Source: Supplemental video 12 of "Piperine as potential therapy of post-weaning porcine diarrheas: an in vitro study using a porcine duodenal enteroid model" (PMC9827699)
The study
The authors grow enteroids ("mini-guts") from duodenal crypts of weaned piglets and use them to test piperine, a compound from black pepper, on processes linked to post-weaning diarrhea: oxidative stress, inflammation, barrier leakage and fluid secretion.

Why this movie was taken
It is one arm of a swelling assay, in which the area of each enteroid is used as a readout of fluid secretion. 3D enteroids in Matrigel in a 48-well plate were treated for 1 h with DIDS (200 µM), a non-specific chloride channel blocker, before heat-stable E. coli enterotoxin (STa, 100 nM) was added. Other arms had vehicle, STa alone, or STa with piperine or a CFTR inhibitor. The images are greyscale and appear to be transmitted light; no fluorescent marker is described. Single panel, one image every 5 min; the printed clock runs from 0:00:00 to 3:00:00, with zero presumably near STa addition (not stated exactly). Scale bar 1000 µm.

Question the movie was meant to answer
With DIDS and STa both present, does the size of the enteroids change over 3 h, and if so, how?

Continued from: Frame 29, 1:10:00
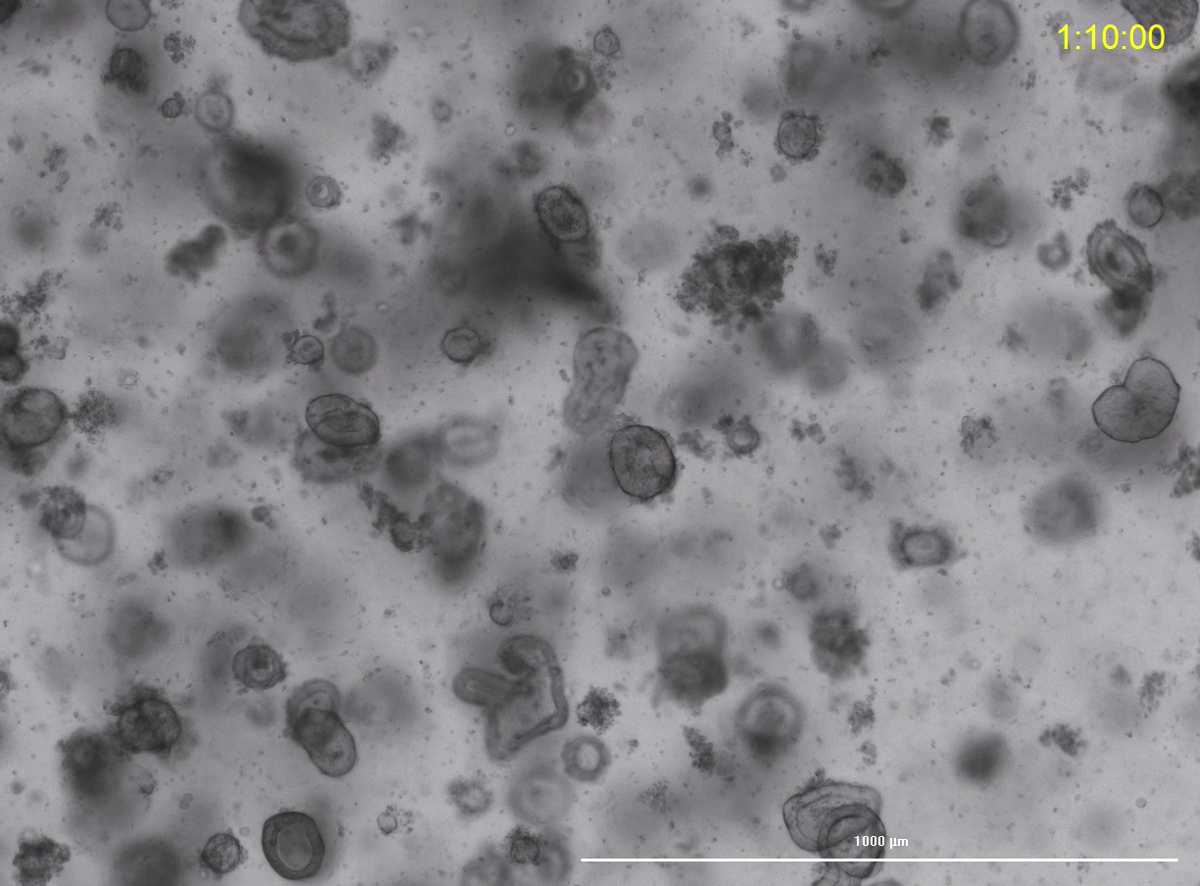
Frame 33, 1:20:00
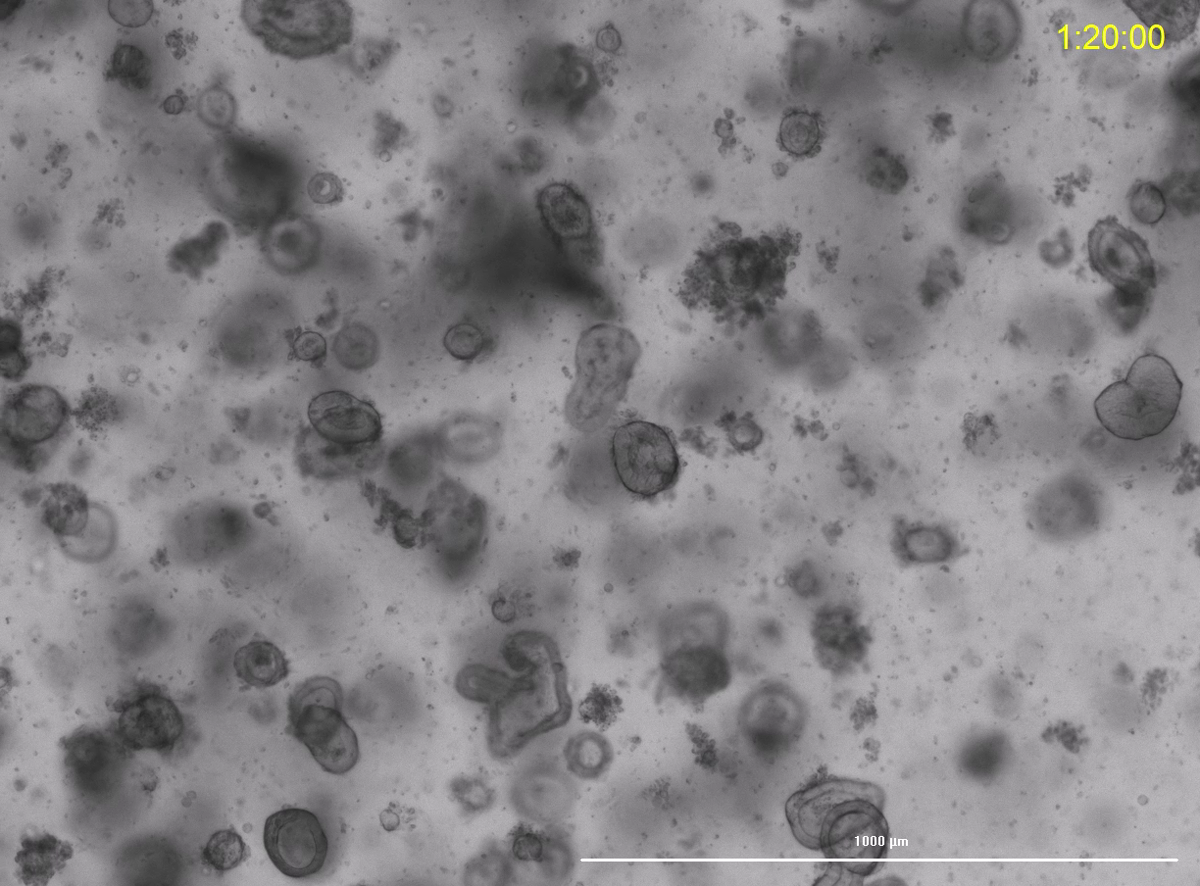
The enteroids go on filling through 1:20, but more slowly in the first strong responder. The dense oval is now about 28% above its starting outer area. The small thick-walled enteroid has gained about 19% and the small round one about 8%, with a lumen near 39 µm. In the kidney-shaped enteroid faint inner lines gather around the centre, possibly the first sign of its lumen parting.

The dense oval allows a rough estimate of transport. Its equivalent diameter rose from about 101 to 113 µm between 0:20 and 1:20. Treated as a sphere, it took in around 0.2 nL, or roughly 0.6 µL per cm² of outer surface per hour. The rate per apical area would be higher because the lumen is smaller than the outside. This is net flow, after any absorption or leakage.

The central oval, at about 110 by 125 µm, has grown only about 2% in area, so its net entry is far slower. The same gel thus holds strong and weak secretors, and DIDS has not imposed a common block.

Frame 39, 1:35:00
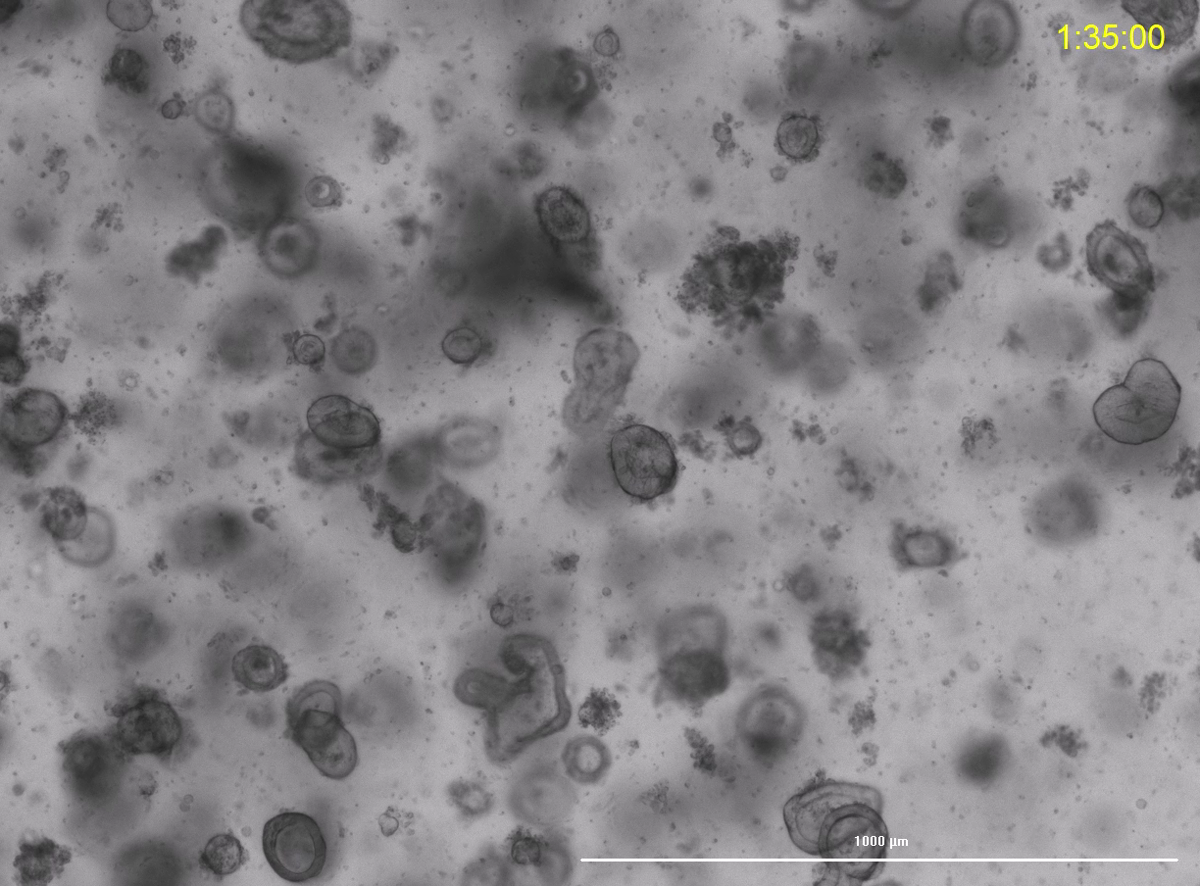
Several enteroids continue to gain fluid over these 15 minutes, at different stages of filling. The dense oval has nearly levelled off at about 30% above its starting area, whereas the small thick-walled enteroid has risen to about 24%. In the kidney-shaped enteroid an arched inner contour is now visible, probably the apical border of a lumen opening within its thick epithelium, although its outer area is only about 4% above the start.

The small round enteroid beside the lobed one shows how filling proceeds. Its lumen is about 40 µm wide inside an epithelium about 20 µm thick, compared with no clear lumen at the start, while its outer area has grown by only about 9%. A fluid space that begins almost at zero enlarges greatly before the outer wall moves much, so a modest rise in outer area can hide substantial secretion.

The central oval stays about 110 by 125 µm. No enteroid collapses, and DIDS is not preventing net secretion.

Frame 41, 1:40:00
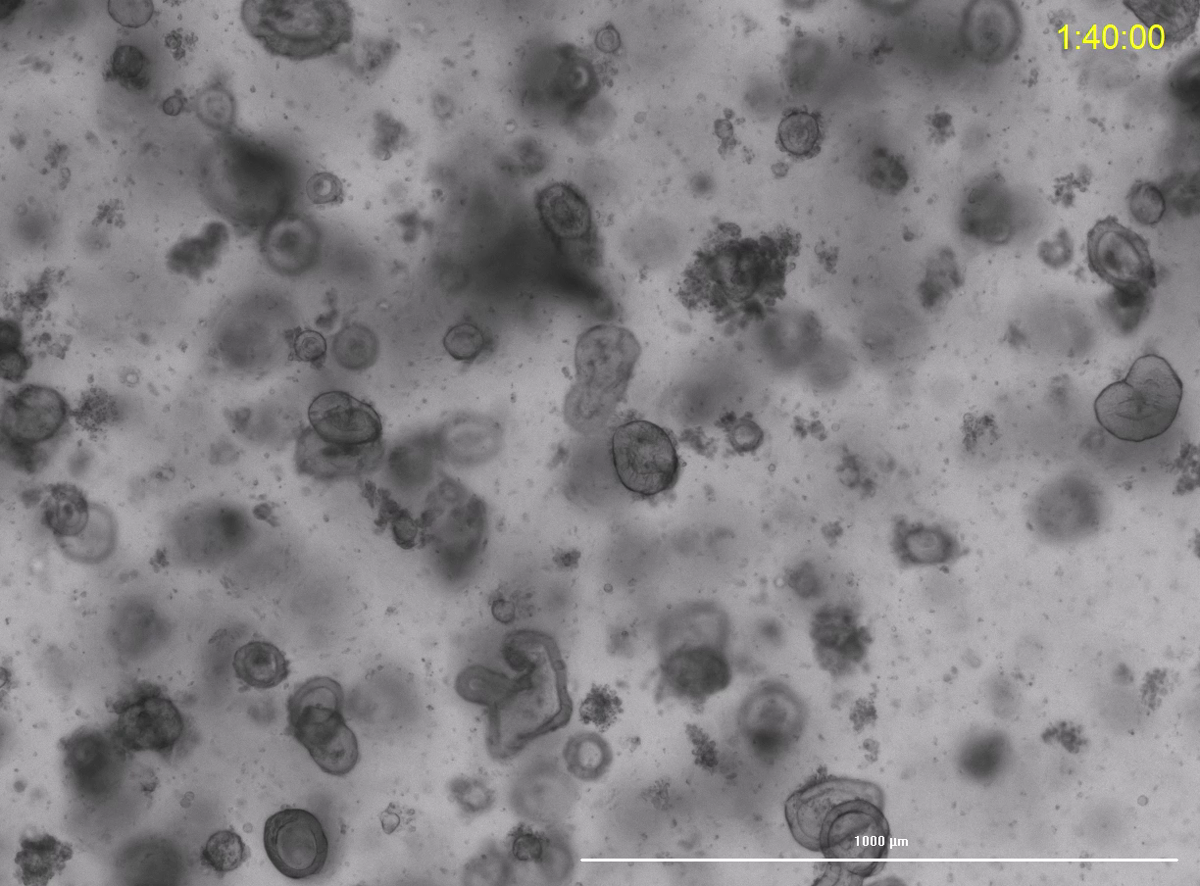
The enteroids gain little measurable fluid over these five minutes, but they hold the lumens they have opened. The dense oval stays about 30% above its starting area and the small round enteroid about 10%. The folded enteroid has become an oval with a clear central lumen, after its lining unfolded over the past hour. The kidney-shaped one shows inner contours more clearly around its centre, with its notch still present.

The central oval remains about 110 by 125 µm. Its short radial lines, probably lateral borders of columnar cells, are easy to see again along its lower side. Their earlier fading was therefore more likely a matter of focus than of cells flattening. The creased oval keeps its internal folds, so its slack wall has not been taken up.

The slowing in the first responder could mean weaker secretion, as luminal pressure and wall tension oppose further entry, or growing leak and absorption. Size alone cannot separate these.

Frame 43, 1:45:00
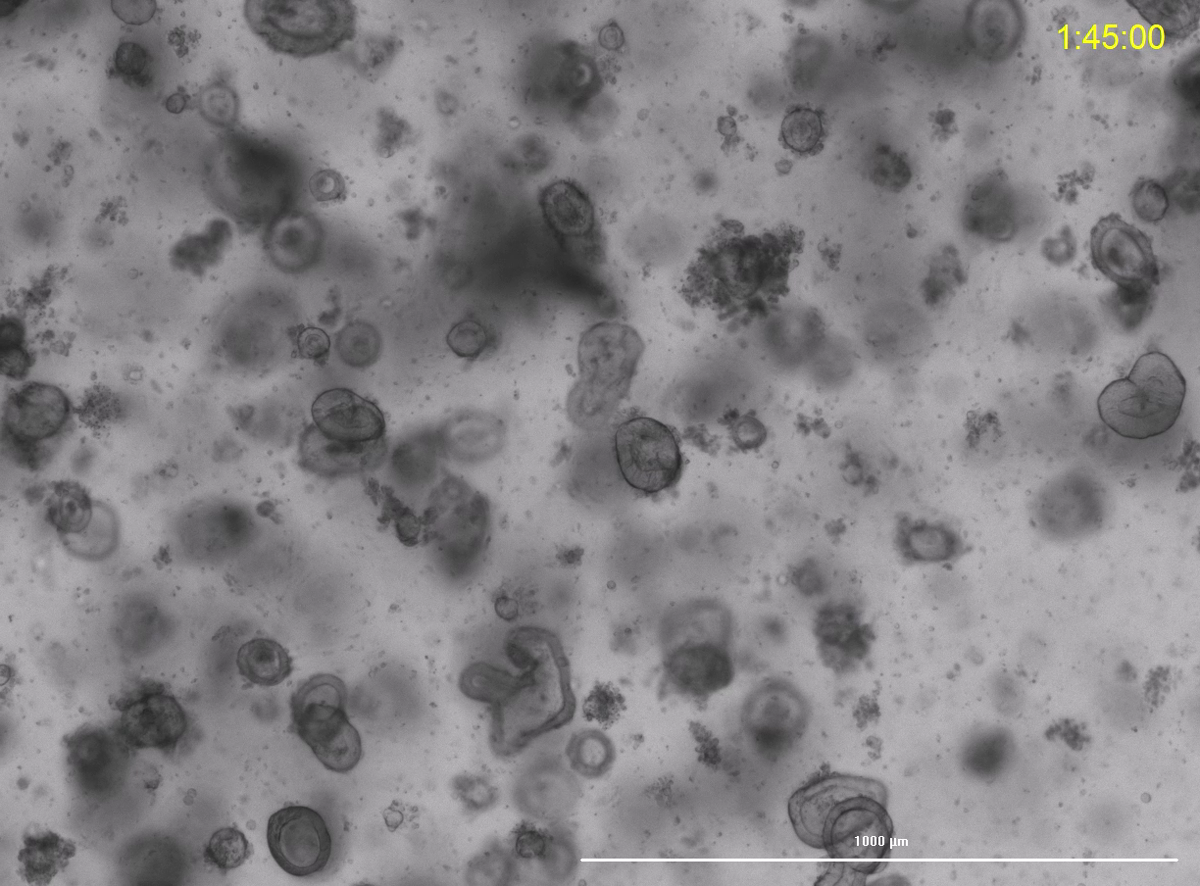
The enteroids show no measurable further gain over these five minutes, and the opened lumens persist. The dense oval is about 31% above its starting area with a lumen near 73 µm, and the small thick-walled enteroid about 24%. Fluid already secreted is therefore being retained, which needs tight junctions that seal reasonably well.

The central oval stays about 110 by 125 µm with its short radial lines visible, so its epithelium shows no sign of flattening. The waisted enteroid just above it also keeps its waist. If it is one sac rather than two overlapping ones, rising luminal pressure should tend to round it up, so it has probably taken in little fluid, though a stiff wall or surrounding Matrigel could also hold its shape.

The mix of filled and barely filled enteroids points to differences in toxin access, secretory capacity or DIDS sensitivity between them, rather than one uniform block.

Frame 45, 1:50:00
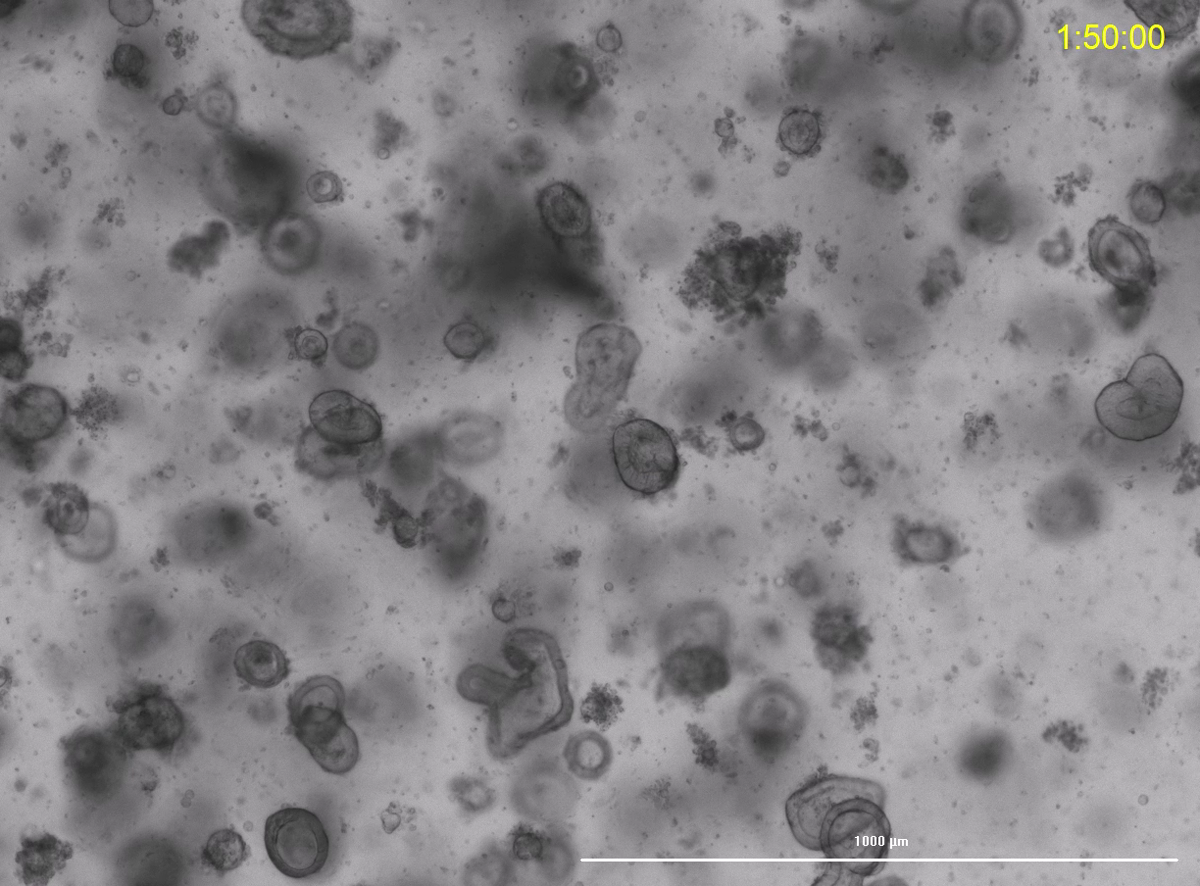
Filling remains too slow to measure over five minutes, and the enteroids hold their fluid. The dense oval stays at about 31% and the small thick-walled enteroid at about 25% above their starting areas. The kidney-shaped one is now about 8% larger overall and its inner contour remains clear, so a slower response there is probably still developing. It keeps its notch, showing that the lumen can begin to open before the outer fold is pushed out.

The central oval stays about 110 by 125 µm, with its inner contour and short radial lines spanning a deep band along its lower side. It has grown about 1%, no more than drift in the measurement.

The large ragged cluster of probably dying cells has not visibly spread, so this interval shows no sign of accelerating cell loss. DIDS may still reduce the rate of secretion, but that needs comparison with the STa-alone arm.

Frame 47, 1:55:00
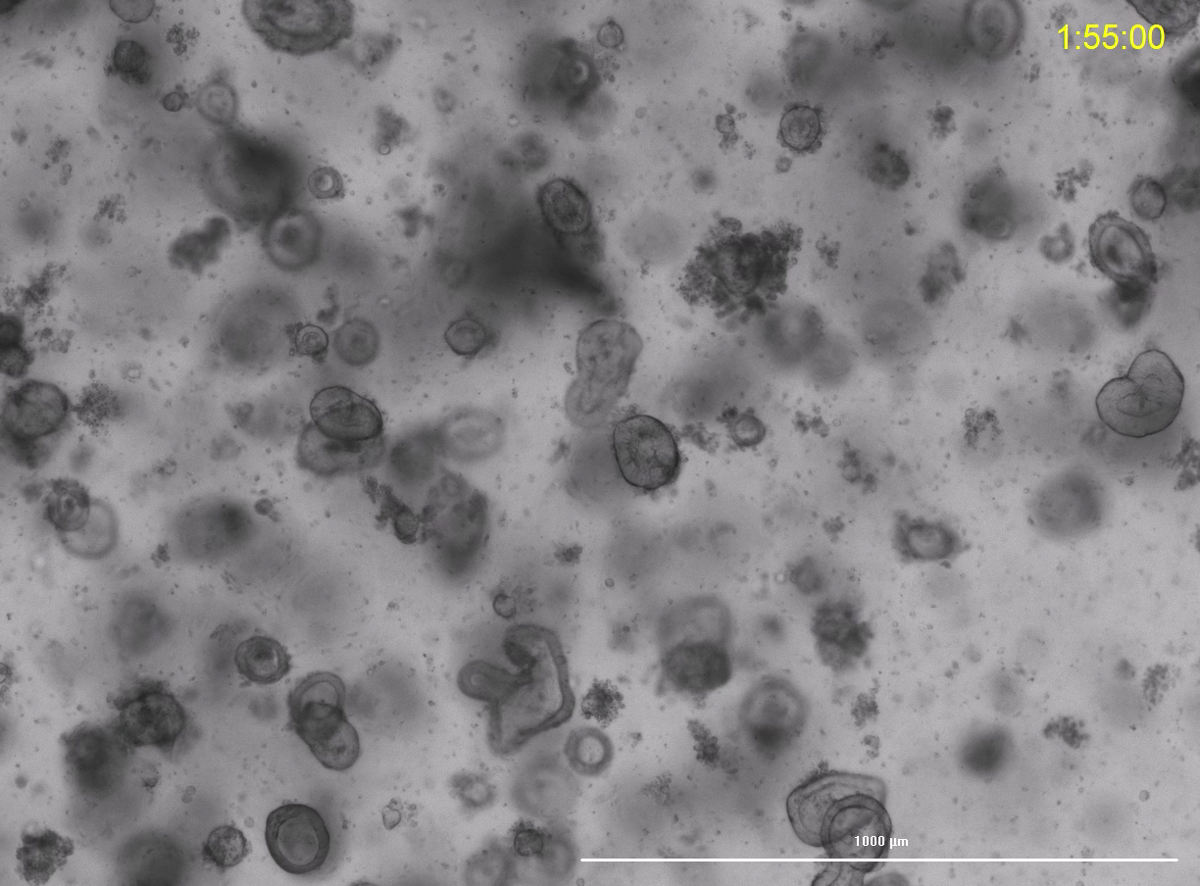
The enteroids show no clear net gain over these five minutes, and the responders keep their opened lumens. The central oval remains about 110 by 125 µm, the kidney-shaped one keeps its notch and inner contour, and the creased oval keeps its internal folds.

The small thick-walled enteroid beside the overlapping pair gives a local record of filling. It is now about 86 µm across, compared with 77 µm early on. Dark material, probably shed cells or mucus, sits in its lumen, and a clear crescent separates that material from part of the apical border. No such crescent was visible during the first half hour, so fluid has entered around the clump and pushed the wall outward. Over the latest five minutes the clump and crescent look the same.

The upper member of the overlapping pair also has an inner arch and a pale space that were absent at the start. The system has moved from active filling to slow filling, or to a balance between secretion, absorption and leak.

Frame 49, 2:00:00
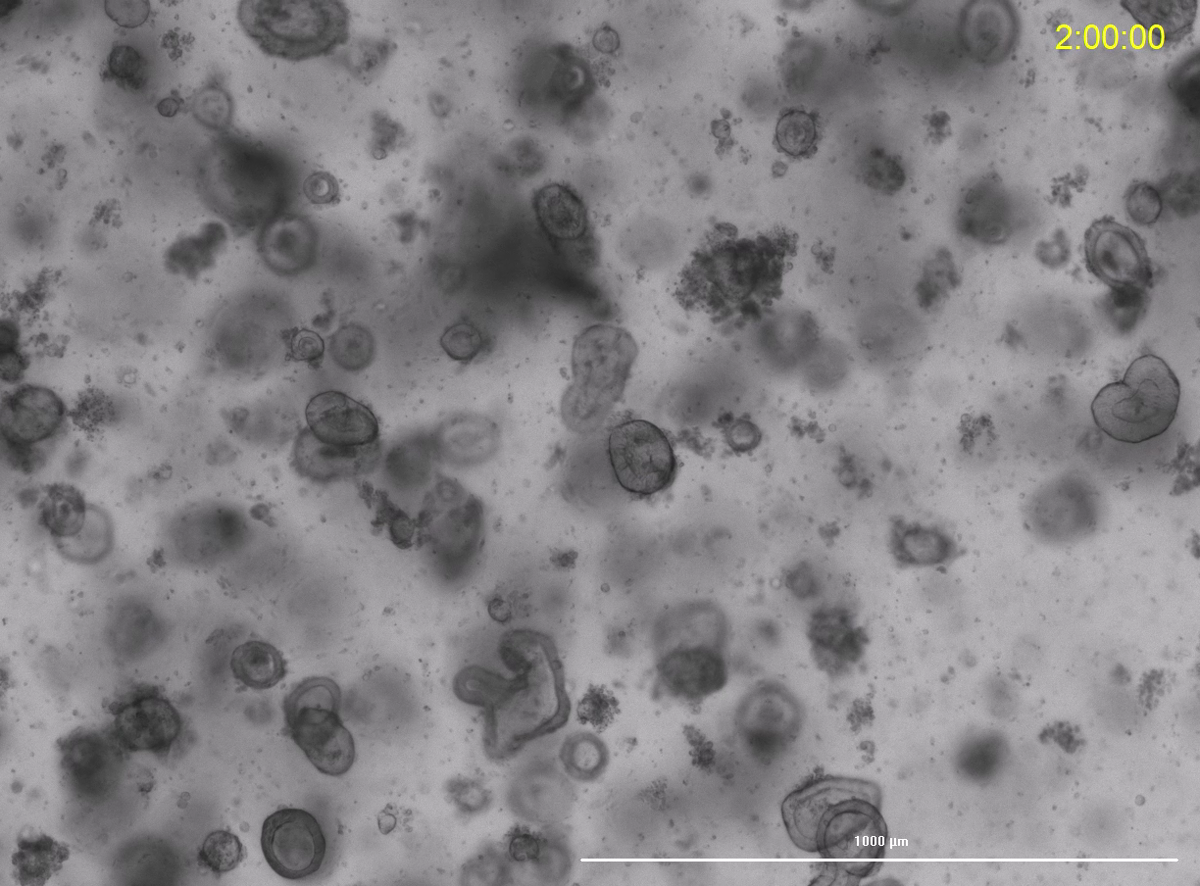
Two hours into the clock, the enteroids hold the fluid gained earlier and add little that can be measured in five minutes. The dense oval is about 32% and the small round enteroid about 12% larger in area than at the start, while the kidney-shaped one is about 7% larger with an oval inner contour. The central oval remains about 110 by 125 µm, and the small branched crease in its lower part persists. Its inner contour and radial lines shift in clarity without outward movement of the wall, so focus explains this better than cells flattening.

STa access no longer looks like a general barrier. The peptide is only about 2 kDa, and in other porcine enteroids it has been proposed to pass tight junctions and reach the luminal receptors (PMC8235647). Lumens opening here within the first hour would fit such a route, though they do not prove that STa drove them. Uneven access between enteroids remains possible. DIDS evidently leaves enough anion transport for net secretion in the responders.

